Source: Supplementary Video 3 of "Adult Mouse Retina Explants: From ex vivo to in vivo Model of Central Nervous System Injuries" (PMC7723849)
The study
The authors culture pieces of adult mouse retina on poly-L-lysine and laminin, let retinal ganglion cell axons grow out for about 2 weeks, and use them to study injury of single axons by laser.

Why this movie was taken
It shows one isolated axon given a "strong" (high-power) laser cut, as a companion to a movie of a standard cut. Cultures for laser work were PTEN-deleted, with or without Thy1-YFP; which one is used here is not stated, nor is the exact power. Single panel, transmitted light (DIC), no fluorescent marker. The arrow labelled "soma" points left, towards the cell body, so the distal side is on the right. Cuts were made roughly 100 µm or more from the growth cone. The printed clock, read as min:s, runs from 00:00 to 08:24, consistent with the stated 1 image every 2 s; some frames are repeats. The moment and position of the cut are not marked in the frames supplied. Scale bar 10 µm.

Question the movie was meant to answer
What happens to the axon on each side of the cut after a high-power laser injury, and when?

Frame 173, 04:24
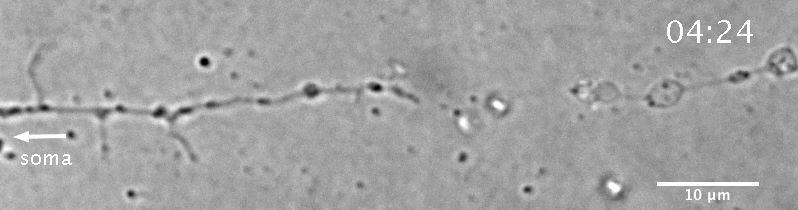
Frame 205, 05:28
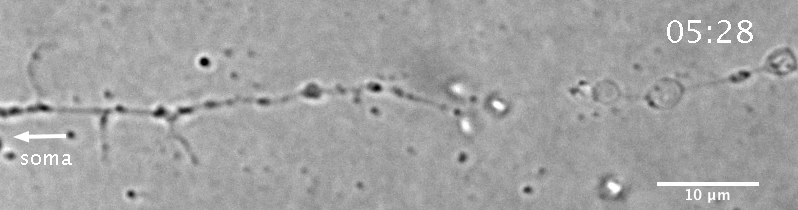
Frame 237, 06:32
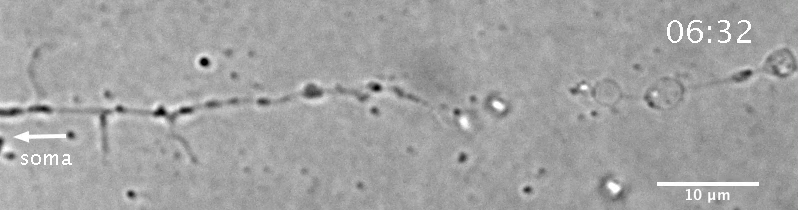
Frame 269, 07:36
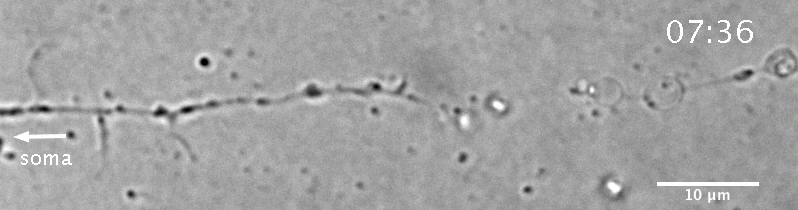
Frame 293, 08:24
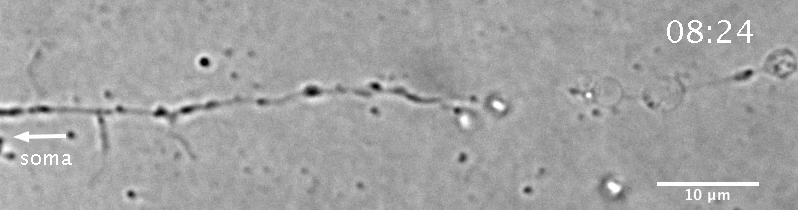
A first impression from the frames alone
A denser stretch of the stump spreads toward the cut at slow-transport or actin-wave speed, starting about 3.5 min after injury. Seen: a denser stretch spreads steadily toward the cut at about 3.5 µm/min from 06:40 and reaches the next node near 08:00. A slower edge behind it moves the same way, while the rest of the stump stays beaded. Known: actin-based growth-cone-like waves in cultured axons move at a few µm/min, and the slow component of axonal transport covers a few mm/day; 3.5 µm/min is about 5 mm/day. Fast motors are over ten times faster, and passive relaxation should have no preferred direction. Inference: the stump may launch an actin wave, a slow cytosolic refill or a microtubule repolymerisation front within minutes of a severe cut. If so, shaft repair would be delivered from the soma side rather than occurring evenly along the shaft. The speed is well timed to mechanism but the sample is one axon and one clear front.

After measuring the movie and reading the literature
Thin strands grow along a cut axon's stump
About 3.5 minutes after a strong laser cut of one nerve fibre, thin strands lengthen along two pinched stretches of the soma-side stump towards the cut, and nearer the cut a visible side-branch folds onto the shaft and appears to do the same, so this looks more like small processes growing along the stump than a travelling repair wave.

What cannot be settled comes first: this is one axon, without a label, and no second strong cut exists. The cause of the fronts is therefore untested.

The observation holds. After a hard cut the soma-side stump becomes beads joined by very thin stretches. From 06:38 a sharp edge leaves one bead and reaches the next node about 85 s later. Timed column by column it never steps back and moves at 2.80 ± 0.05 µm/min, slower than the reported 3.5; a second edge covers 1.4 µm at 1.6 µm/min. These are 2 of 10 thin stretches; two more darken near the tip and six do not fill. The stretch between the two fronts stays flat and drift is small, so stage movement does not explain them, although one debris particle suggests a slight focus change near onset. A search blind to direction ranks both fronts first after the cut. It found nothing equal before the cut, but injected fronts of similar strength were recovered in only 9 to 16 of 21 trials, so absence in the intact axon is weak evidence.

The interpretation fares less well. An actin wave should be a flared, travelling hump, and delivery from the soma should cross the stump in order. Instead a uniform rod lengthens from a bead, stays put behind its tip and stops at the node. Front 1 lies 0.1-0.2 µm to one side of the shaft. Nearer the cut, a visible side process folds onto the shaft and darkening then spreads towards the cut. An outward edge of similar speed also ran along a neighbouring side branch before front 1. The best reading is filopodium-like processes growing along the collapsed shaft, at about even odds.

Several results go against it. Front 2 lies on axis. Fronts 1 and 2 have no identified parent process. One bead lost darkness as its internode gained, which suits local refill, though the other bead gained. Microtubule re-entry also remains open. Direction is not proven: two agreeing fronts are weak evidence, and one short stretch shows a poorly fitted soma-ward edge. Speed does not decide, since actin waves and wave-free elongation both run at 2-3 µm/min and adult retinal microtubule tips at 4.8.

The standard-cut movie shows soma-ward edges only among its top hits, but its shaft never beads. The paper describes strong cuts as spreading degeneration and shows the stump still beaded at 60 min. This is brief local activity, not shown repair. Membrane, tubulin and cytosol labels in repeated strong cuts would separate the readings.

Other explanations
1. Microtubule or filament bundle re-entering the pinched shaft (18%). For: on-axis front 2; direction; adult RGC comets are 98% anterograde. Against: front 1 is slower than those comets (4.8 µm/min), and off axis.
2. Local cytosolic refill from the next bead (20%). For: bead x 26-51 loses about 900 units of integrated darkness while the internode gains about 2,170. Against: bead x 179-192 gains; uniform off-axis rod; DIC darkness is not mass. Passive refill can have a direction if beads differ in size, so the first reader's argument against it is weak; two fronts agree by chance with probability 0.5.
3. Actin wave (6%). For: 2-3 µm/min, anterograde, widening in and behind. Against: no flared travelling hump; stops after 4 µm.
4. Slow axonal transport from the soma (2%). For: speed only. Against: local starts, flat internode between fronts.
5. Focus, drift or the shaft sliding sideways (4%). For: one debris contrast changes near onset. Against: flat internode, small drift, moving edge.

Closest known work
Nearest opened for speed and direction: PMC4805541 (passages), actin waves at 2-3 µm/min, nearly all anterograde, widening the neurite. Differs: uninjured young neurons, growth-cone-like flare. 
PMC5741660 (passages): waves at 2.2 ± 0.4 µm/min and wave-free neurite elongation at 2-3 µm/min; speed does not separate them. 
PMC12876149 (passages): EB3 in adult RGCs at 0.08 µm/s, 98% anterograde; no cut, single comets. 
PMC7886671 (passages): nearest for recovery of beading; varicosities in seconds, half recovery over 20 min, under fluid pressure; no moving front in the passages read. 
PMC5779230 (passages): laser axotomy and new growth cones; no shaft fronts in the passages read. 
Left as new: strands extending along pinched stretches of a beaded stump within minutes of a severe cut, in one axon. Not found in ten title/abstract searches.

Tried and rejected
A first trace missed the axon and was replaced. A single stump-wide wave was rejected: 6 of 10 thin stretches did not fill. The automatic whole-stretch fit of front 1 gave r=0.49 and 1.37 µm/min because it includes columns at the node and side branch (x 98-101); the fit on x 54-92 is used. Near-simultaneous filling near the tip at frames 239-245, which could have suggested a synchronous trigger, was traced to a side process folding onto the shaft. Bead-mass balance is inconclusive (one loses, one gains). Absence before injury is weak: a front of 11 grey levels is missed in 12 of 21 injections.

